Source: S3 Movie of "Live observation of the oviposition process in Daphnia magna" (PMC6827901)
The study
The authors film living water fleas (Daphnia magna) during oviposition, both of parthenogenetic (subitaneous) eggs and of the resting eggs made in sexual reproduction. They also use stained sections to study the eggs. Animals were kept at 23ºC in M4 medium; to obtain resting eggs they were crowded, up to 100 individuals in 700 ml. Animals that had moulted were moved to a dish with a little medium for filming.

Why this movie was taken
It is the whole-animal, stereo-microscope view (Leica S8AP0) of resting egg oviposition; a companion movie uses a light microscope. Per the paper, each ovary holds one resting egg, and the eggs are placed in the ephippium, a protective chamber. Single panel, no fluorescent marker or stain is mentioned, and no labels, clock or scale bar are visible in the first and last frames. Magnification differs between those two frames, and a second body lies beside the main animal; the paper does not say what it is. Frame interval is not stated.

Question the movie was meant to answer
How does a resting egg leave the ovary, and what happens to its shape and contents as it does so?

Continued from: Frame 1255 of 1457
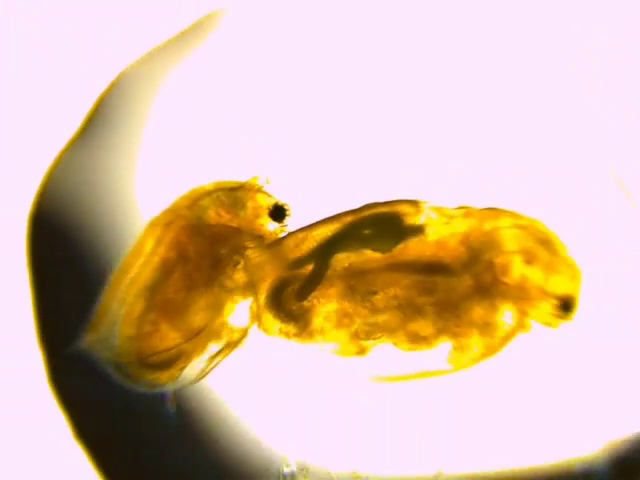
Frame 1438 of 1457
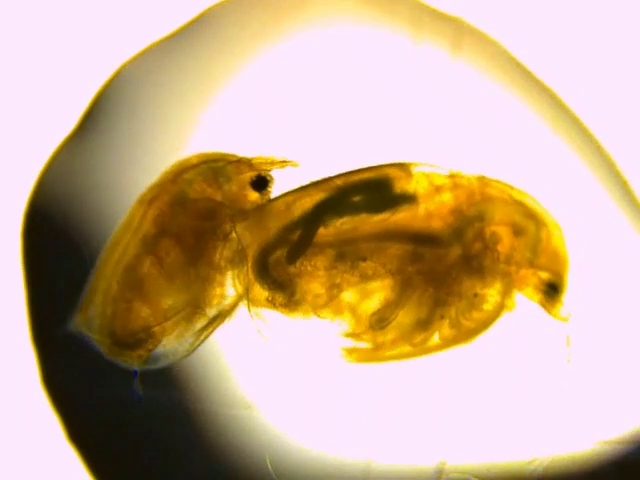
The probable male makes two more full flexing cycles and then rests. Its trunk is drawn into a tight curl that lasts until about frame 1320, leaving the rear carapace clear enough to show its mesh, then shoots the postabdomen out. It curls again near 1360 to 1375 and extends a second time, claws outside the carapace from about 1381 to 1402. After that the trunk lies slack with the gut near the rear corner. The cycles are slower than the run just before, so the drive may be waning, but the strokes themselves are still complete. They point away from the female's brood chamber and I see no sperm release. Its swimming antenna rises above its head, then sweeps forward past the eye, perhaps to brace against the female. The filament stays across her rear margin.

The female's limbs move, opening a wide gap at the ventral gape. Her eggs remain long and narrow-ended in the brood chamber: the rear ends stay blunt and the pale spot persists. The ventral bulge looks a little flatter at times, which may be body roll or slight settling. They show no clear return to a rounded shape.

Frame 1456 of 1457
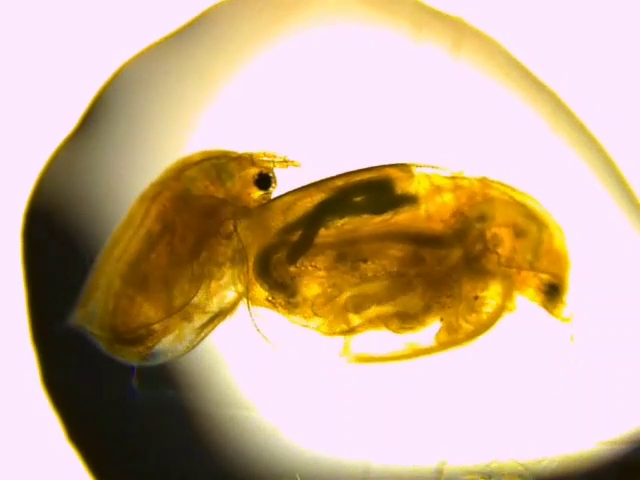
The female ends the movie with her eggs lying in the brood chamber, still drawn out. The mass keeps its broad front, pale spot and two blunt rear ends, and the ovarian knob that emptied earlier has not returned. The egg's long narrow tail shows that it does not regain a rounded form within the movie, although I cannot say how long that is.

Her clearest action is muscular. The limbs shift at the ventral gape, a slender part reaches across it, and the limb mass then draws up from the ventral carapace, leaving a long open gap. This is probably a large limb stroke or a sweep of her postabdomen, and the eggs do not visibly respond.

The probable male briefly raises and spreads its antennal branches, then lowers them. Its hind trunk makes no full stroke, its filament still crosses her rear margin, and no sperm release is visible.

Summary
In sexual *Daphnia*, each of two ovaries loads one large egg with yolk, and each egg passes through an oviduct at the ovary's rear into the dorsal brood space, built as an ephippium. The movie probably opens late in laying. The opaque mass dorsal to the midgut is egg material already in the chamber, and the stalked knob at its rear is the last yolk in one ovary. In the paper's companion close-up (S4), egg and ovary meet at the same sharp angle and the ovary dwindles to a similar round knob.

From about frame 85 to 736 the knob shrinks steadily and vanishes, while the notch in the front of the egg mass fills and its lobes broaden. After that the mass keeps a broad front and two blunt rear ends, probably two eggs, with a pale gap between them visible from about 958. A neighbour, probably an attached male, thrusts its postabdomen out repeatedly from about 115 to 1402, most often between 1072 and 1246. Frame interval is unknown, so real rates cannot be given.

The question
The movie answers this in part. It shows the end of passage: the yolk seems to leave the ovary as a thin stream through a narrow neck (85, 385, 568), with no whole egg squeezed through at once. The egg outside acts as a soft bag, filling at the front as the ovary empties behind (85, 268, 568, 700), and closes to a smooth tail when the knob is gone (736, 751). It is not seen to round up by 1456. The start of laying is not shown, the oviduct itself is not resolved, and the knob as ovary is inferred from position and the companion film. Body roll adds to some shape changes but does not easily explain a steady loss behind with a gain in front.

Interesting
1. The shrinking knob is slow and steady, without visible steps tied to the male's strokes or the female's limb beats. This suggests a sustained local force, such as ovary wall contraction, or body fluid pressure. It is tentative, because fast small pulses would be missed. Film the knob at fixed focus with a timestamp, and test muscle and actin inhibitors.

2. The egg keeps a long, narrow tail after leaving the ovary. Its soft surface may stay easily deformed until a stiffer envelope forms or the chamber moulds it. Daphnia magna's subitaneous eggs are described as more or less spherical once in the brood pouch (PMC4108089). Follow laid resting eggs longer, inside the chamber and freed from it, and section them at set times to see when the envelope stiffens.

3. The pair stays together while an egg is being laid, with a filament, probably a first-limb flagellum, across her rear margin. The male's strokes come irregularly at first, then every 42 to 48 frames between 1072 and 1246, after the ovary has emptied. This could be fertilization timed to laying, guarding, pushing or cleaning. I am moderately sure of contact, less sure of sex. Image the antennules and limb hooks, stain for sperm in the chamber, and separate pairs before and after the knob empties to score fertilization.

